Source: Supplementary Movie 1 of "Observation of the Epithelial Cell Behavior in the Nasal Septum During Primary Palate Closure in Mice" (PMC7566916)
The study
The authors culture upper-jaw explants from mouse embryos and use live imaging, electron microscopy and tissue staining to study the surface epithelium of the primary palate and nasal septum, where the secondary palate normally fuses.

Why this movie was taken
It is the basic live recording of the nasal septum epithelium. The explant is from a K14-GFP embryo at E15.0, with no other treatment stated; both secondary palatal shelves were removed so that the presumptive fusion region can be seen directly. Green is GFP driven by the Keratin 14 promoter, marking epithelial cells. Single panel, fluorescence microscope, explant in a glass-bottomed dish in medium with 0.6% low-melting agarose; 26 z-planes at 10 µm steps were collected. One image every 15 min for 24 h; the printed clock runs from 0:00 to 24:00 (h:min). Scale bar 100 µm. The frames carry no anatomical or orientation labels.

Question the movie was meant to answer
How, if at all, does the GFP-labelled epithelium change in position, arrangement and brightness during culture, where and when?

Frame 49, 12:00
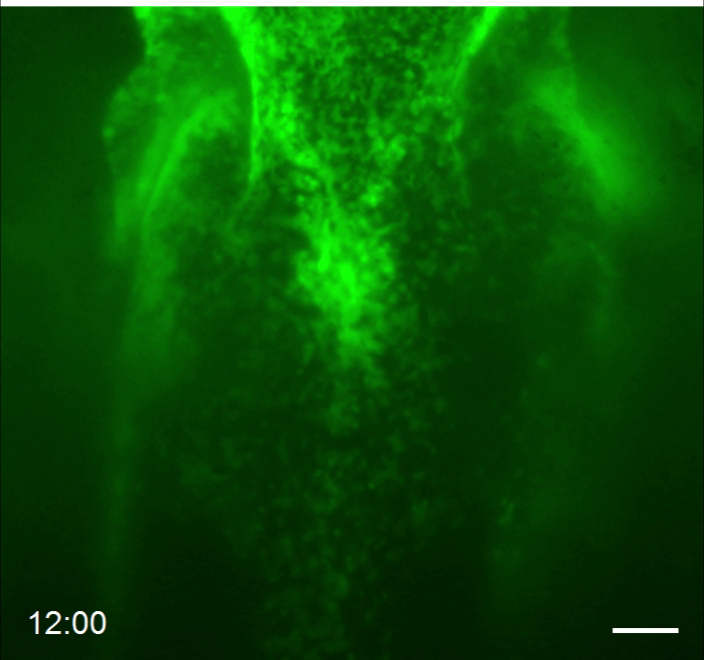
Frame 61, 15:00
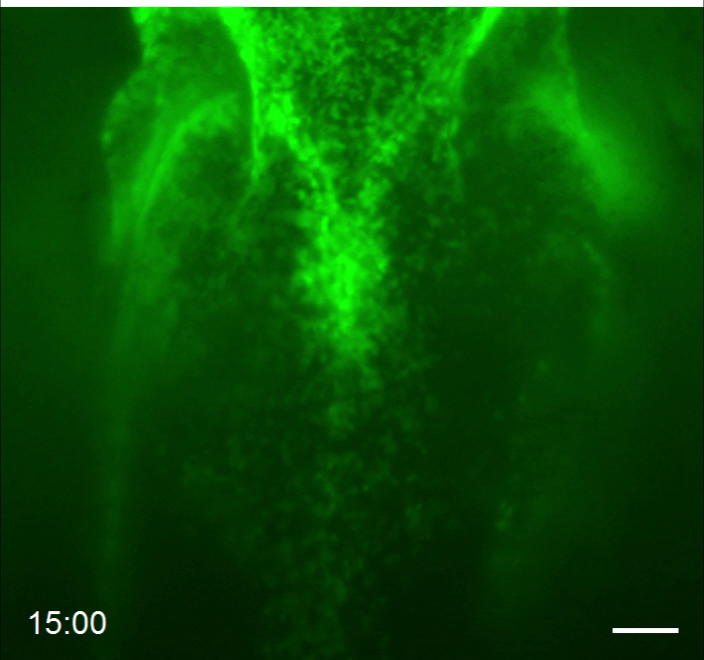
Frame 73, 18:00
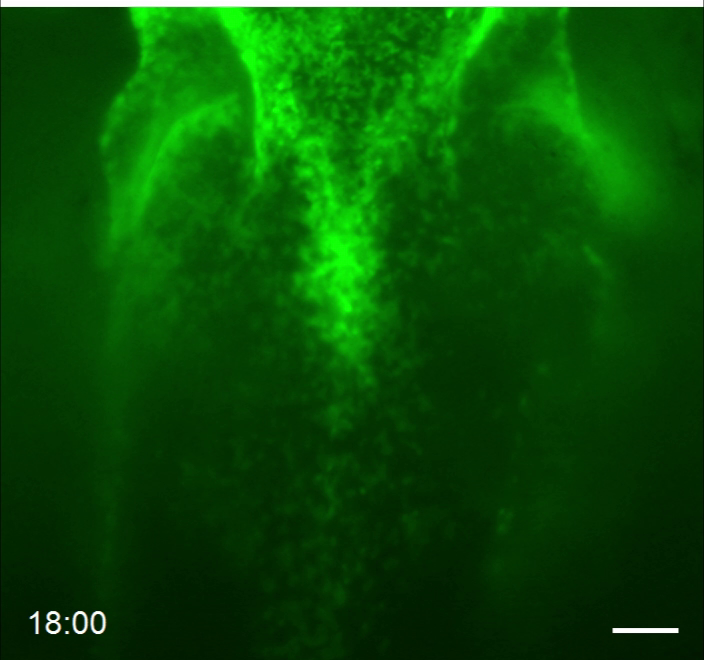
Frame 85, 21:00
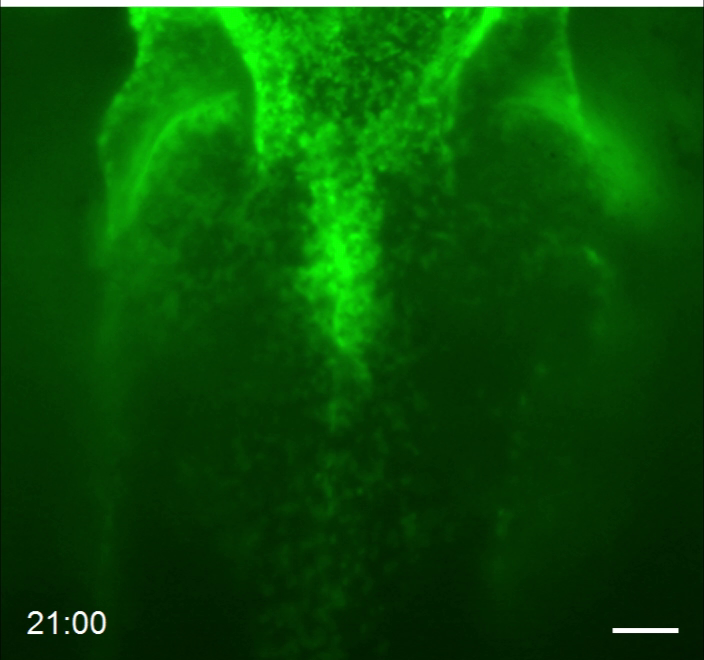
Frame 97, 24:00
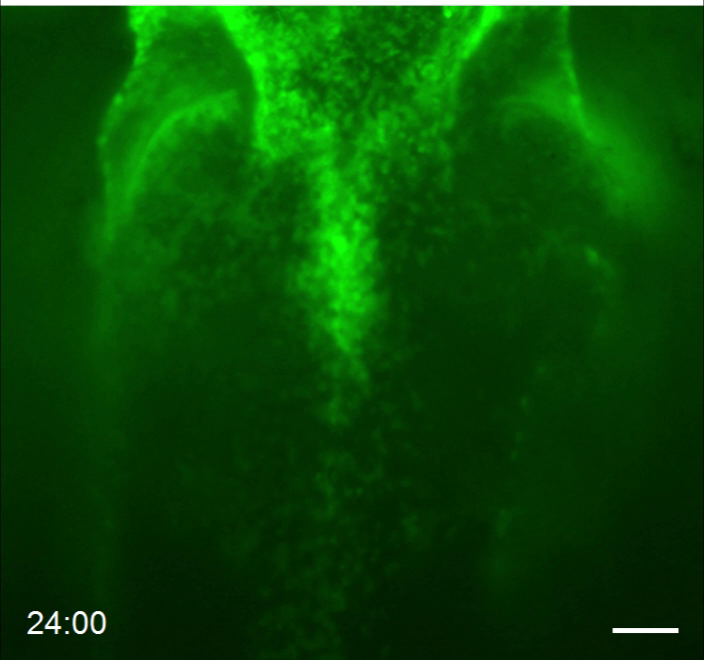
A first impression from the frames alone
The fork advances like a zipper, faster than the epithelium flows. Frames: the arms are distinct at 15:00, fray by 18:00, and from about 18:30 bright epithelium fills the notch. The fork retreats roughly 50 µm toward the broad end, while the column and nearby clusters move less than 10 µm that way. The gain lasts to 24:00, with a small cleft just above it. Inference: the junction advances as a state change or as local packing of epithelium from both arms, not as simple transport of tissue. Zipper-like meeting of two epithelial margins is known in other closures. Here it would happen within one tissue surface, with no palatal shelf. Thickening, a furrow closing, or stronger GFP could look the same.

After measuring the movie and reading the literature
Midline tissue patch grows forward by sideways gathering
In one filmed mouse nasal septum, the point where two bright bands of surface tissue meet moves forward about 50-75 micrometres, and the simplest, not fully proven, reason is that the tissue gathers and packs at the midline, without a zipper.

What cannot be tested comes first: the movie has no height information and no resolvable cell tracks, so the mechanism stays open. It shows one fork in one explant, and the only other movie has no such structure.

The fork does advance. Between 15 and 24 h the meeting point of the two bright arms moves anteriorly, by 42-78 µm in the stable definitions. In six of six definitions it goes further than the tissue behind it. The notch fills while the column dims, so illumination is not the cause, and the flanks drift only 1-4 px.

Two details of the first reading change. The advance begins near 10 h, not at 18:30, and quickens from about 6 to 9 µm/h. Tissue just behind the fork moves 20 µm forward over 15-24 h; only the mid-column moves about 10 µm.

The simplest cause is gathering and packing. The arms travel about 21 px medially by 15 h and keep closing, their separation at y=170 falling from 46 to 33 px. Carrying the 15 h image forward with the measured flow recovers 41-67% of the advance. If signal is also conserved as area shrinks, the brightness observed at 24 h is 0.74-0.83 of that expected in nine of nine boxes, with the notch only 2-9% above the column. That leaves little room for a strong local state change.

The evidence has limits. The conserved model places the fork within 6 px in only six of 18 cases. It overshoots at every fixed threshold, and after correction for uniform loss it falls short in eight of nine. Shifted flows also push the fork forward, and for 15-24 h one or two of four fit as well or better. So position alone is weak evidence; the convergence itself and the brightness budget carry the argument. I put packing at about 60%. A modest GFP increase, layering or a height change may contribute; sections of other explants show thick epithelium with extruding cells.

A strict zipper is not supported: no opening is seen, and GFP-positive epithelium fills the notch throughout.

The paper already states that the extruding region expands rostrally, and Fig. 3F-H shows the open V becoming a filled band. Another explant shows the same end state. What remains new is small: fork speed, its lead over tissue flow, and slow convergence after 8 h, which the text passes over. All main and supplementary figures were viewed.

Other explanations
1. Travelling state change or stronger GFP in notch cells: about 18%. For: passive transport leaves 33-59% of the advance; relative to passive transport the notch is 1.03-1.10 and the column 0.89-0.95; a 2-9% local excess remains after conservation. Against: nearly uniform observed/conserved ratio in 9 of 9 boxes. Cannot be separated without height or a second label.

2. Height change, furrow closing or fold entering focus: about 14%, or a contributor. For: single panel; thick epithelium in sections of other explants. Against: notch sharpness not rising; gradual in the tight definitions (largest steps 11 and 7 px). Decisive test (z-stacks) unavailable.

3. True zipper with adhering margins: about 5%. For: fork geometry. Against: textured GFP-positive epithelium fills the notch throughout, no opening seen. Cell contacts cannot be seen.

4. Drift or illumination: about 1%. Against: flanks move 1-4 px, notch and column change oppositely.

The remaining about 2% is for causes not considered.

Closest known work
NEAREST, opened in full: PMC7566916 (source, same movie). Same: rostral expansion and midline gathering. Left as new: fork speed, its separation from tissue flow, and slow convergence after 8 h, in one explant.

PMC4388528 (opened by passages): convergence by intercalation, extrusion and actomyosin in fusing secondary shelves, with contacts that 'zipper closed'; Myh9 enriched at the presumptive septum fusion point. Differs: two shelves in contact.

PMC6562562 (opened by passages): K14-GFP unpaired shelf, collective migration and expanding mesenchymal exposure. Differs: opening, not filling.

PMC9188751 (opened by passages): streaming migration in the seam; cautions about unpaired cultures.

PMC6060112 (opened by passages): periderm retained on the Runx1 mutant septum; fixed tissue.

PMC7008250, PMC7614165, PMC13754217 (not opened, search abstracts only): neural tube zippering, a moving fusion point between folds.

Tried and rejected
Loose thresholds (0.6-0.75): jump over the cleft. Valley-depth fork: unstable. Phase correlation over the fork: false 63 px shift. First warp with unsmoothed Jacobian: noisy. Claim that both flow components are always needed: withdrawn, fails at fixed thresholds. Claim that the fork-position fit alone proves packing: withdrawn after shifted-flow nulls; the shifted nulls were compared without loss calibration, which is not fully even-handed. Scripts that failed: a check (argument error), a check (no output; repeated in 37). Movie 2 as control: no comparable structure. Searches found no report of septum fork kinematics.

